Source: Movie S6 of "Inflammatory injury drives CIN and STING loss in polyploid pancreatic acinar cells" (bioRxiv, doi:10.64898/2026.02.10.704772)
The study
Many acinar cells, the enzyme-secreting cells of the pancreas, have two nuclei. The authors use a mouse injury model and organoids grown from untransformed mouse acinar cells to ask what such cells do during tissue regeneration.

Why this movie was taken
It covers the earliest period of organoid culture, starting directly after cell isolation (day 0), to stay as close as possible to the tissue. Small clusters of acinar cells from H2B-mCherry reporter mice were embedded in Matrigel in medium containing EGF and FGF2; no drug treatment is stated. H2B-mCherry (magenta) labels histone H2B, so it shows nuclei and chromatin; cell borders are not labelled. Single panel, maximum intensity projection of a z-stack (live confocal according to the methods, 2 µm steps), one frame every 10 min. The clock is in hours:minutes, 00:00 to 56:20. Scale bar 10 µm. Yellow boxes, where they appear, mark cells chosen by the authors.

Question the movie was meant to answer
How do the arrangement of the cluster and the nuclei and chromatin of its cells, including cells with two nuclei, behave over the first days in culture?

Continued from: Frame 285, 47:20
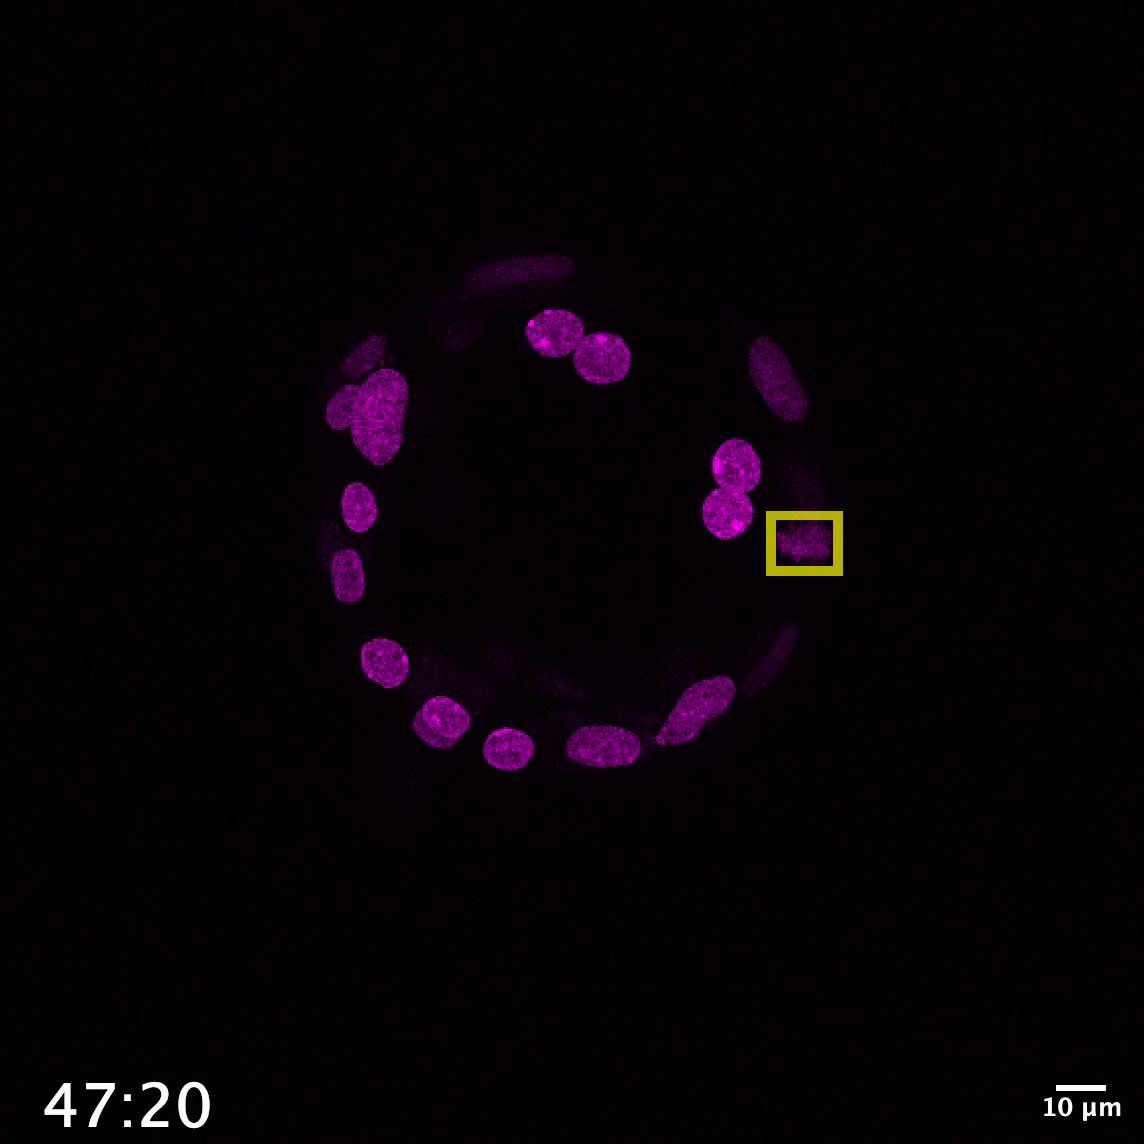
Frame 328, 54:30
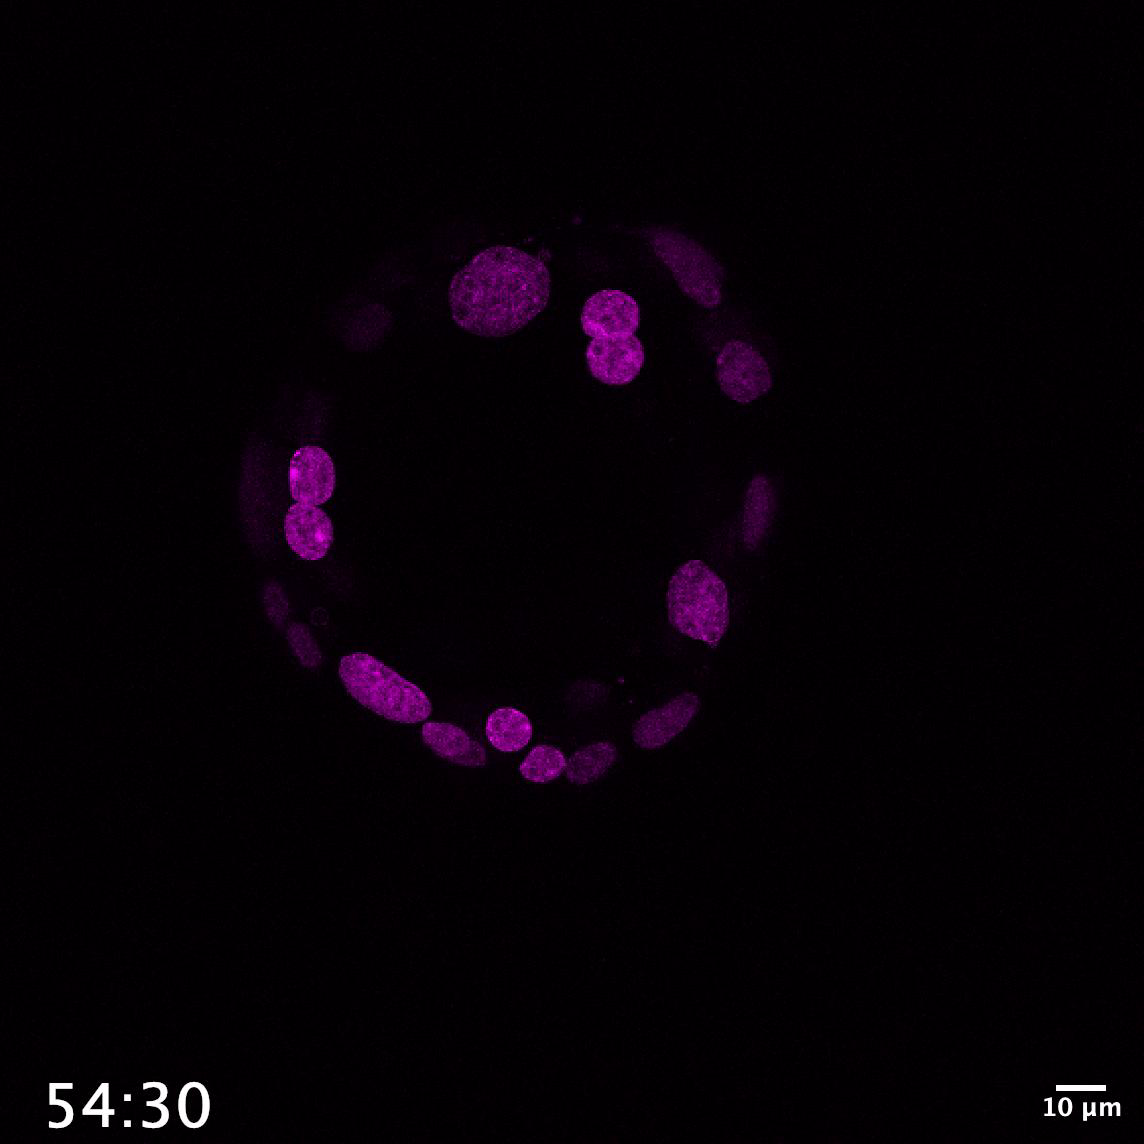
The right-flank cell that was at a metaphase-like plate at 47:20 divides. At 47:30 its chromatin has split into two masses about 16 µm apart, still joined by a thin chromatin bridge; by 48:30 they are two interphase-like nuclei about 20 µm apart. The lower daughter keeps a small tail on the side facing its sister, probably left from the bridge. Only one nucleus was clearly visible beforehand, so whether this cell was binucleate is uncertain.

The two daughters of the largest binucleate cell stay separate, with no renewed condensation. This fits mononucleate daughters, although ploidy and cell borders remain unmeasured. Meanwhile the two touching pairs hold about 9-11 µm while advancing roughly 90° and 50° anticlockwise. They are strong binucleate candidates that have not divided, showing that cell-cycle entry is uneven.

Rotation therefore regains pace, while the cyst widens modestly to about 107-112 µm, probably through lumen growth and wall thinning. The elongated right-flank nucleus left by the unboxed joint mitosis opens to about 18-20 × 16-18 µm as it moves onto the top. It is probably a flattened nucleus turning face-on, but its large size also fits a single daughter carrying the pooled chromosomes of two nuclei.

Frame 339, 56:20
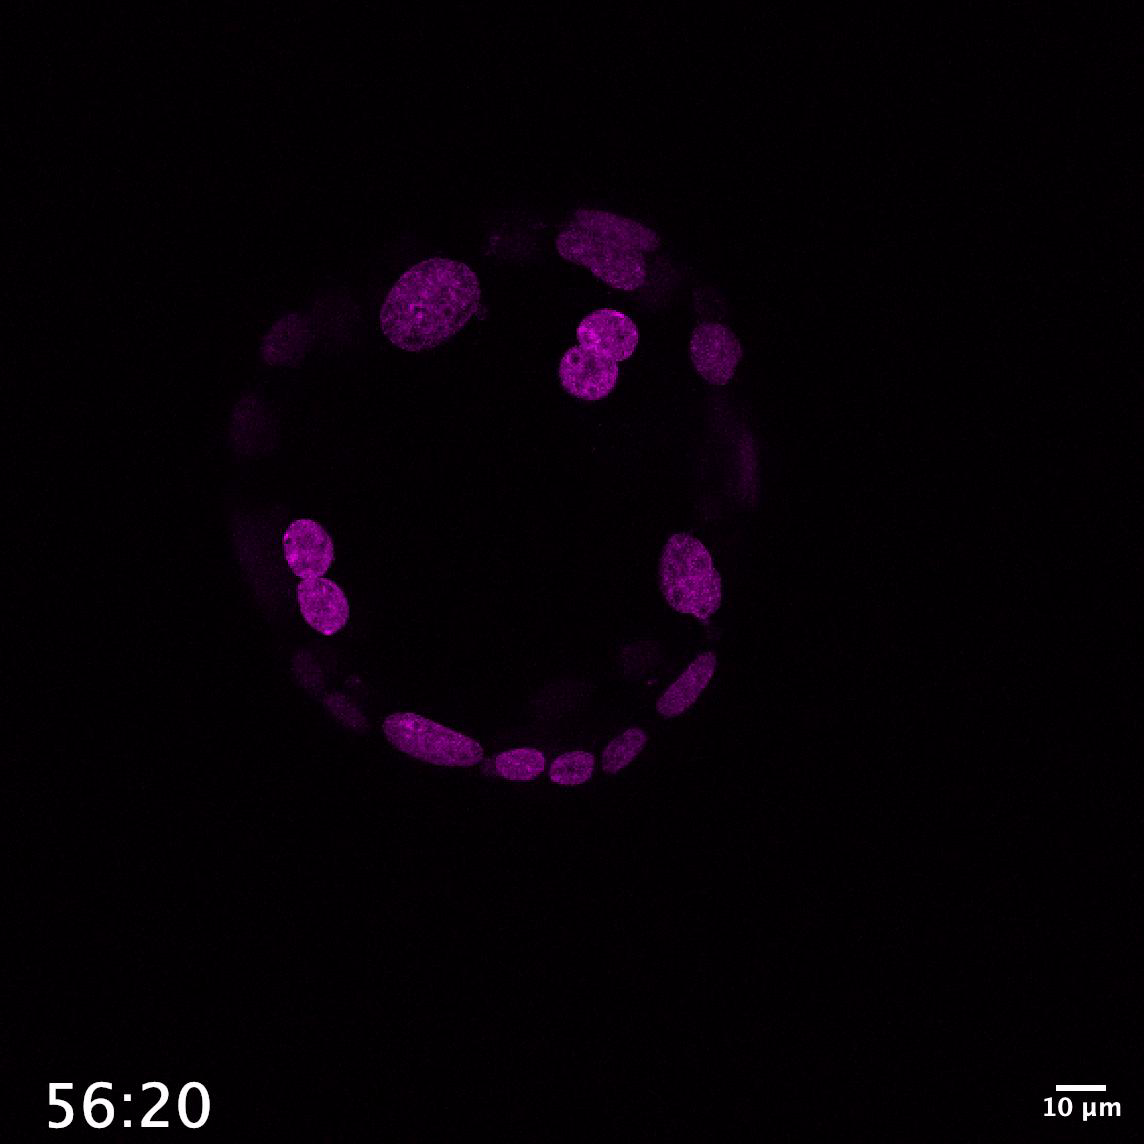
The cyst keeps turning anticlockwise as an uneven, thin-walled sheet, with no cell visibly entering mitosis. Left-wall nuclei advance about 20-24° around the ring, the large top nucleus about 17°, but bottom and right-flank nuclei only 5-10°, so cells must slide or crowd at the bottom. There, the round nucleus lying inside the wall drops about 7 µm outward and flattens into the single-file row, probably as its cell stretches over the lumen.

The top pair hardly advances but pivots at the end; both touching pairs keep roughly constant spacing (about 9 and 12 µm). They remain strong, undivided binucleate candidates in interphase. The lobed profile at the upper right emerges as a second outline slides out from behind the first, so it is probably two overlapping nuclei. Small H2B-positive buds beside two large nuclei may be blebs or micronuclei. Both nuclei are daughters of joint mitoses, and the right-flank bud sits on the side that faced its sister, so missegregated chromatin is a plausible origin, though not proven.

Overall, the cluster rounded, hollowed and rotated before mitosis began. Its apparent joint mitoses fit binucleate cells yielding mononucleate daughters, some with lagging chromatin, while other candidates stayed binucleate.

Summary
Freshly isolated acinar cells formed a hollow, rotating cyst before any visible division. At 00:00, round interphase nuclei, mostly about 8 µm wide, lay in a flattened cluster. It rounded up by 04:50 and rolled, turned briefly anticlockwise around 10:00, reversed to clockwise from about 11:00, and was a smooth ring with a nucleus-free centre, probably a lumen, by 16:40. Rotation stalled at 18:10, reversed again by 19:40, and then continued anticlockwise at varying speed, probably through junction-coupled traction on Matrigel. The cyst widened to about 107-112 µm as many wall nuclei flattened.

Mitosis followed more than a day and a half of rearrangement. Two boxed nuclei condensed in step at 38:40, merged into one plate-like figure by 39:30 and split into two daughter masses at 39:40. A faint boxed pair merged and separated between 41:00 and 41:40. The two largest nuclei condensed together by 42:10-42:20, merged by 42:40 and split at 42:50. An unboxed faint pair merged at 43:40 and split at 43:50. A right-flank nucleus condensed at 47:00 and was in bridged anaphase at 47:30. Two touching pairs remained in interphase to 56:20.

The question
The movie answers this largely. The cluster becomes a rotating, cyst-like ring (00:00, 16:40, 18:10 to 30:00), with chromatin remaining in interphase until about 38:40. Four pairs then follow one route: synchronous condensation, one combined figure, then two separating masses (clearest at 38:40 to 40:10 and 42:10 to 43:10; fainter at 41:00 to 41:40 and 43:30 to 44:00). This fits binucleate cells pooling their chromosomes on a bipolar spindle and yielding mononucleate daughters. Specks or threads between separating masses suggest frequent lagging chromatin or bridges. The right-flank division shows only one clear starting nucleus. Some candidate binucleate cells did not divide. Without borders or a DNA measurement, the movie cannot prove that nuclei shared a cell, that cytokinesis finished, or that daughters were polyploid.

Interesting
1. The collective rotation reverses twice, around 11:00 and again at 18:10 to 19:40. Cells may repolarise their traction together. The reversals are clear; the cause is a guess. Rac or integrin inhibition, with actin and membrane reporters, could test it.

2. The two largest nuclei ranged from touching to about 30 µm apart, then closed from 22 to 14 µm and merged into one mitotic figure. Nuclei may therefore roam in a shared cytoplasm and be gathered for mitosis. I am fairly confident of the spacing, apart from projection effects, and of the shared cell. Membrane and microtubule labels, with nocodazole or dynein inhibition, would test both claims.

3. Small H2B-positive bodies or threads lie between the daughters at 39:40, 41:40, 42:50 to past 44:00, 44:00 (unboxed pair) and 47:30, and two large daughters still carry small buds at 56:20. Pooling two chromosome sets may raise segregation errors and seed micronuclei. Their presence is clear; their fate as micronuclei is a guess. Kinetochore and lamin reporters would test it.

4. Nuclei of the undivided pairs reach about 10-12 µm by 56:20, against roughly 8 µm for most nuclei at the start. This could reflect activation, DNA replication without division so far, or flattening. Confidence is low to moderate. Three-dimensional volumes, a PCNA or FUCCI reporter, and EdU with DNA quantification would distinguish these.

